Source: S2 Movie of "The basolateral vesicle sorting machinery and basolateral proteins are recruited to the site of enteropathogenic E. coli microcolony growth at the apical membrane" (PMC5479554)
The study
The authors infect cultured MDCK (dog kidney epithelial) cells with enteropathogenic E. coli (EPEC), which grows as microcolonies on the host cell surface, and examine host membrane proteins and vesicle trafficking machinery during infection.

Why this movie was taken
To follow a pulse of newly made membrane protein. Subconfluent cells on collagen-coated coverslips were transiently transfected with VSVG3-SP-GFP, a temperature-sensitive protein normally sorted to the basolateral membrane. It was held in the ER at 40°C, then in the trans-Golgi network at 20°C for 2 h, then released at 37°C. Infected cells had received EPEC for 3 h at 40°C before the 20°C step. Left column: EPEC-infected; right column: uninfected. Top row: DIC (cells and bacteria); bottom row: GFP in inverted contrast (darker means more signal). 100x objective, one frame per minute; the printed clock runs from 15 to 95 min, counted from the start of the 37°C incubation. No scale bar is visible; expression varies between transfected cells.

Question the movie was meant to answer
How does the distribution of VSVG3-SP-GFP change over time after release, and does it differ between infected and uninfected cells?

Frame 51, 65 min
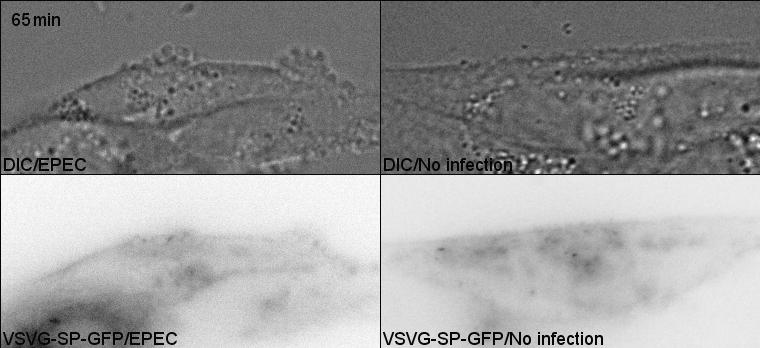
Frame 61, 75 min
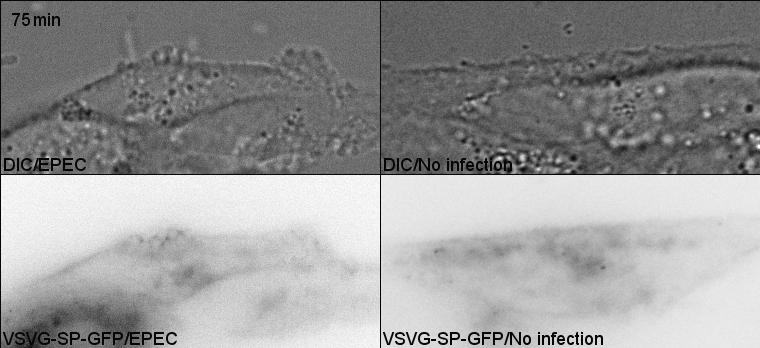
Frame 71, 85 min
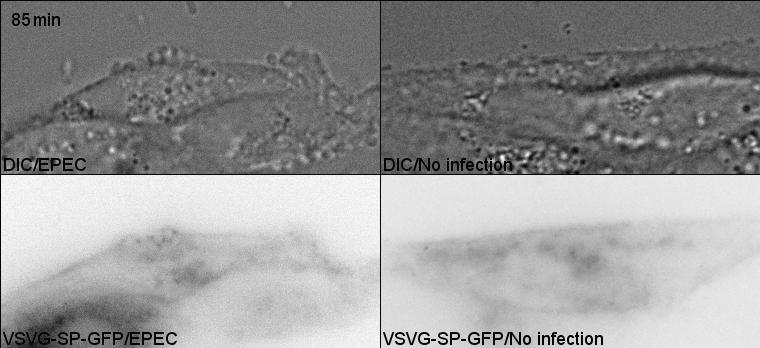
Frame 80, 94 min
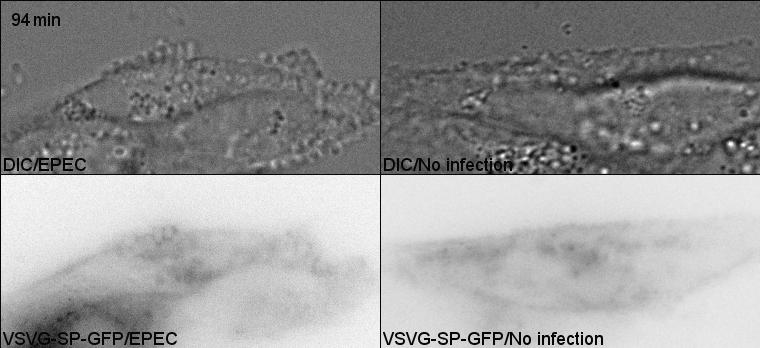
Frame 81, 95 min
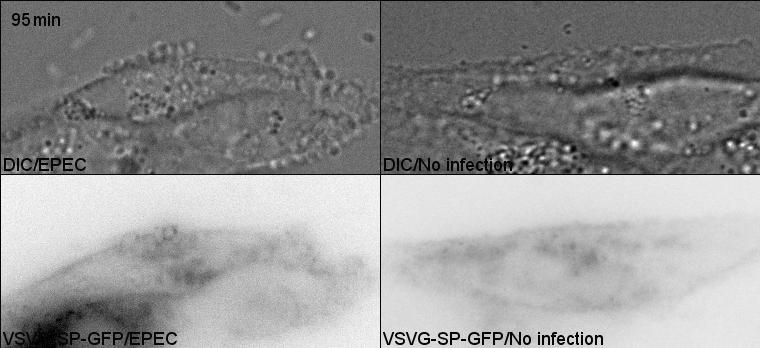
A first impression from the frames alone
Spots and arcs close into a lasting bacterium-sized ring, with a second loop beside it. Arcs meet in a small ring by about 79 min that stays in place to 95 min, and a neighbouring loop appears from about 91 min, with brighter spots on the rims. A known EPEC pedestal would be expected as a cup under the bacterium. A nearly complete ring in one focal plane suggests a deep cup seen in cross-section, membrane rising up the bacterial sides, or partial engulfment. The rim spots suggest local subdomains such as docked vesicles, folds or junctions where neighbouring cups touch.

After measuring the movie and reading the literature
Newly made membrane protein outlines attached EPEC bacteria
In one infected cell, a freshly released host membrane protein outlines two bacterium-sized gaps beside attached EPEC, but in the raw images neither outline is closed, and the paper already says this protein gathers around individual bacteria.

The claim of closed rings fails its main test. In raw pixels, 0 of 2 loops is closed: held-out frames show a rim at 29 of 36 angles for the main loop and 24 of 36 for its neighbour, and the missing part in both is the side facing away from the cell. The base is strong, 37 and 49 grey levels above the gap. The apparent closure comes from a shoulder on the steep fall in signal outside the cell, which background subtraction and the eye turn into a rim.

What remains is modest but real in this one colony. GFP outlines two adjoining gaps at the row of bacteria, with bright spots where they meet. The side walls of the main loop are about 1.4 um apart. In background-subtracted images it is complete from 76-78 min when aligned on independent DIC granules, and in every frame from f60 by at least 0.86 of its angles when aligned on GFP. It lasts to the end and travels with the colony, sliding about 4 px past the cell's granules from f62 to f75.

I read the loops as open cups of host membrane, perhaps with vesicles under them, along the base and flanks of bacteria. That reading is inferred. The DIC cores lie 5-6 px outward of the gaps, and the channels could not be registered. The bacteria were rearranging as the loops appeared, so membrane growth cannot be separated from tilting, packing or focus. Nothing supports engulfment. The nature of the bright spots is untested.

Specificity is limited. No uninfected edge window reached a complete score (best 0.86 of angles in 25 windows), but one other infected-edge site did, and equal ring scores occur deeper in the infected cell. The second bacterial cluster does not exceed the uninfected control, so I withdraw it as a repeat. The other movie has no membrane marker.

The core result is in the source paper. Its introduction says VSVG localizes around individual EPEC, and Fig 5B shows this colony with the late outlines. Fig 2 shows AQP3 honeycombs around individual bacteria. S6 Fig could not be opened. Cup shape and timing are not discussed in the passages read, but engulfed EPEC and proposed immature phagocytic cups are in print for other strains. What is left as new is a shape detail in a single colony, which I rate as ordinary.

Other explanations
(a) Flat honeycomb between close-packed bacteria, without deep cups: about 0.17. For: Fig 2 en-face honeycombs. Against: strong base and missing far side.
(b) Vesicles or puncta aligned by chance, joined by blur: about 0.13. For: rim is dominated by nodes; equal ring scores deeper in the cell and an extra closed score at (128, 68). Against: two adjoining bacterium-sized loops at the bacterial row, moving with the colony and not with the granules.
(c) Partial engulfment or closed wrapping: about 0.03. For: far-side signal rose from about 30 (f50-52) to about 50 (f62-64). Against: it does not exceed the lumen in either loop; DIC cores lie outward.
(d) Display artefact of the last frame: under 0.02; the loop is present from f62-64 at the latest.

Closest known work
PMC5479554 (source; opened): same colony and protein, already described as localizing around individual EPEC. What is left is only the open-cup shape and its timing in one colony.
PMC2782363 (opened in passages): ruffles engulf EspT-carrying EPEC, which form pedestals around their circumference in vacuoles; its discussion mentions a hypothesis that intimin-Tir binding produces immature phagocytic cups. Differs: fixed cells and electron microscopy, other strains; it says E2348/69 forms tight microcolonies that mask the invasion phenotype.
PMC11421376 (opened in passages): phosphoinositide sensors and EspH in large patches at infection sites. Differs: HeLa cells, patches not rings.
PMC6615643: search hit only, not opened; EPEC remodels endosomes and surface polarity.

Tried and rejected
First crop lay below the bacterial row. First ring search locked on another cavity and was redone. DIC-GFP registration from the cell edge was too scattered. A second-cluster repeat was proposed by eye, then failed to exceed the uninfected control. The GFP-registered closure time of 70-72 min was not reproduced by DIC-granule registration, which gives 76-78 min. A generic ring score was rejected as evidence by itself. Searches for deep EPEC cups or membrane wrapping found nothing closer.

